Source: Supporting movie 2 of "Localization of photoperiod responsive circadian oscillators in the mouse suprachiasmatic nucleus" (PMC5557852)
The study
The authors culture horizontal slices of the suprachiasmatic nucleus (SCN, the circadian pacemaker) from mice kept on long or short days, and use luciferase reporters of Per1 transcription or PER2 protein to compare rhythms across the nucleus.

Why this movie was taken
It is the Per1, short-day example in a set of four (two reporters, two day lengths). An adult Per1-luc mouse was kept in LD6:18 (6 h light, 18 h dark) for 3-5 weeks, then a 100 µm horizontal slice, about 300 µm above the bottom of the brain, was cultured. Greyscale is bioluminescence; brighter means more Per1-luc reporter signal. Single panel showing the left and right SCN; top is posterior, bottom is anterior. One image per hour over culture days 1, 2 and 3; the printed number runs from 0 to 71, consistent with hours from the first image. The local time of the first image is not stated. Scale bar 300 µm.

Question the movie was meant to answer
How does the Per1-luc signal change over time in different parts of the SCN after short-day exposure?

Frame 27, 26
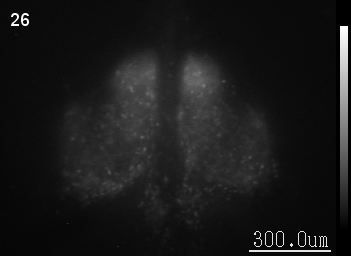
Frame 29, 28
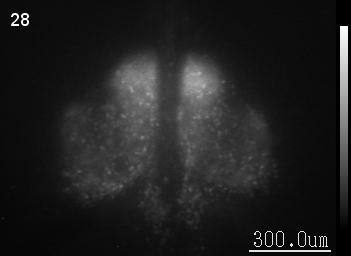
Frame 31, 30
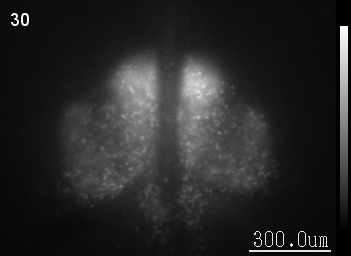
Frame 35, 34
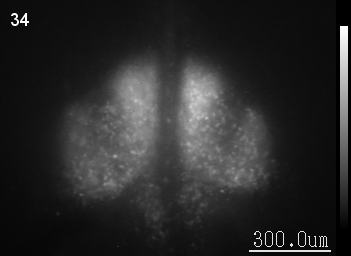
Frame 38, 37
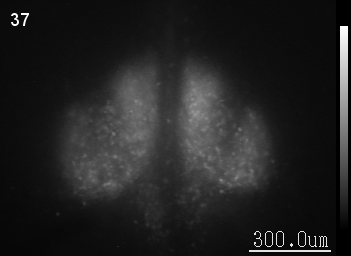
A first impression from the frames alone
The third cycle may be stretched: leading cells and troughs recur at about 23 h, but medial and anterior crests come later. From the notes, troughs fall near hours 22-23, 45-46 and 68-70. The medial crest moves from about 33 to 58 and the anterior band crest from about 34 to 59, roughly 25 h each, against 23-24 h the cycle before. In the sheets, single ventricular and rim cells are lit at hours 46-48 while the columns are still filling at hour 58, so trough to medial crest takes about 12 h in cycle three against about 10 h in cycle two. Inference: without light, the tight phase grouping left by short days may be relaxing, with late regions drifting later while leaders keep pace. Weakening coupling in culture, or a changed waveform in each cell, are alternatives. Hourly frames and broad peaks make the difference only marginally resolvable.

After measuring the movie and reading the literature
Third daily peak came late across one slice
In one slice of the mouse brain clock from a short-day animal, the third daily peak of Per1 reporter light came about 1.4 hours later than the previous interval predicted; most of that delay was shared by the whole slice, and a further half hour or so, clearest on the left side, was added outside the early-peaking posterior tip.

The brain's daily clock, the SCN, is a network of cells that keep roughly 24-hour time. In this short-day slice, Per1 reporter light rises first at the posterior tips and then sweeps into the medial, anterior and lateral body. The first reader saw a stretched third sweep and suggested that the tight timing left by short days was relaxing.

What cannot be tested comes first. There is one short-day Per1 slice and three crests. The long-day Per1 slice fails on day 3, and single-cell contrast is too noisy. The cause is therefore open.

What is seen is a late third crest. The crest interval grows from 23.35 to 24.75 h, and it grows in 402 of 413 boxes. That includes 69 of 74 boxes at the posterior tip, so the reader's central contrast, leaders on time and followers late, does not hold. The leaders' apparent 23 h comes largely from choosing spots already lit in cycle 3; spots chosen in cycle 1 give about 24.1 h.

On top of the shared delay there is a smaller regional one. The body lengthens more than its own posterior tip in 147 of 150 left and 126 of 144 right boxes, by about 0.7 h at crest but only 0.35 h at half-fall. The left lengthens more than its mirror position in 177 of 190 pairs. These boxes share light and are not independent.

Several results narrow this. Lag and spread shrink in cycle 2 before growing: on the right the crest lag is 2.50, 2.10 and 2.65 h, almost back to its start. Removing posterior haze takes away about half of the change in the left anterior and center, though little in medial tissue. Regional bandpass signals are mixed, and some show no lengthening. The short-day PER2 slice shows no lengthening, but it is a different reporter and animal.

My reading is a slice-wide transient in culture plus a modest stretching of an existing gradient, mainly on the left. Since both nuclei saw the same days, a local tissue difference is a plausible contributor; short-day relaxation is possible, not shown.

The source paper measures phase on day 1 and plots at most 48 h; day 3 appears only as images (Fig 1b; Supplementary Fig 1). A regional lag emerging in culture is known in mouse, and short-period caudal and long-period rostral regions are known in rat, where untreated slices nevertheless held their lag. What remains is a single-slice case of a known kind.

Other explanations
Probabilities are for the main cause of the extra regional lag or of the whole effect; they overlap and need not sum to 1.
1. Short-day phase grouping relaxing (the reader's): 0.15. For: body exceeds posterior in 147 of 150 left and 126 of 144 right boxes. Against: leaders slow too (69 of 74), cycle 2 is tighter than cycle 1, right lag is near its cycle-1 value, left and right differ, PER2 short-day slice lacks it. Long-day control not testable.
2. Weaker coupling or poorer tissue, mainly left: 0.25. For: amplitude falls (posterior left 147 to 92), within-body crest SD left 0.67, 0.69, 0.94 h. Against: maps stay smooth and correlated; right body SD barely moves (0.78, 0.76, 0.86). No coupling test.
3. Light scattered from the posterior tip advancing its neighbours on days 1-2: 0.1 for the whole effect, likely a contributor in left anterior and center. For: haze subtraction. Against: medial and right center unchanged; cannot slow the posterior tip.
4. Changed waveform: 0.1. For: fall shows half the regional excess of crest. Against: slice-wide rise, crest and fall all shift by 1.35-1.45 h.
5. Detrending, drift or hourly sampling: under 0.05.
6. Unlabelled pause or timing error: under 0.05 for the regional part, which differs by place; a common offset inside the shared part cannot be excluded, although frame-to-frame change is smooth.

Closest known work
Nearest: PMC6867713 (opened, passages), mouse PER2::LUC slices. Same: a shell-core phase difference typically emerges over time in vitro in L12 slices, linked to a period difference. Differs: L12/L20 rather than LD6:18, PER2, and shell versus core rather than posterior versus body.
PMC9578605 (opened, passages), rat Per2::dLuc horizontal slices. Same axis: caudal-medial leads with period under 24 h, rostro-lateral over 24 h, and differences grow under forskolin. Differs and speaks against: vehicle slices kept phase differences from day 1 to 5, and left and right periods matched (24.8, 24.9 h).
PMC5179103 (opened, passages): PER2::LUC, long versus short days; cycle-to-cycle variability higher in anterior, and lower in short days; no directed third-cycle lag.
PMC6170461 (opened, passages): adult mouse slice periods about 22.6-22.7 h; a lasting 24.75 h would be unusual, which suits a transient.
Left as new: only the cycle-by-cycle numbers for one LD6:18 Per1-luc slice.

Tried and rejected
Single-spot local contrast: SD mostly 2-3 h, cannot test single cells. Regional bandpass signal: mixed, e.g. right anterior 23.60 then 23.32 h and right center 22.92 then 24.12 h, against left medial 23.35 then 25.70 h. Early-lit spots as fast leaders: selection effect. Long-day Per1-luc control: most boxes fail. Duplicate frames, drift and detrending do not explain the effect; haze explains part. Searches for left-right asymmetry and culture transients found no closer match.

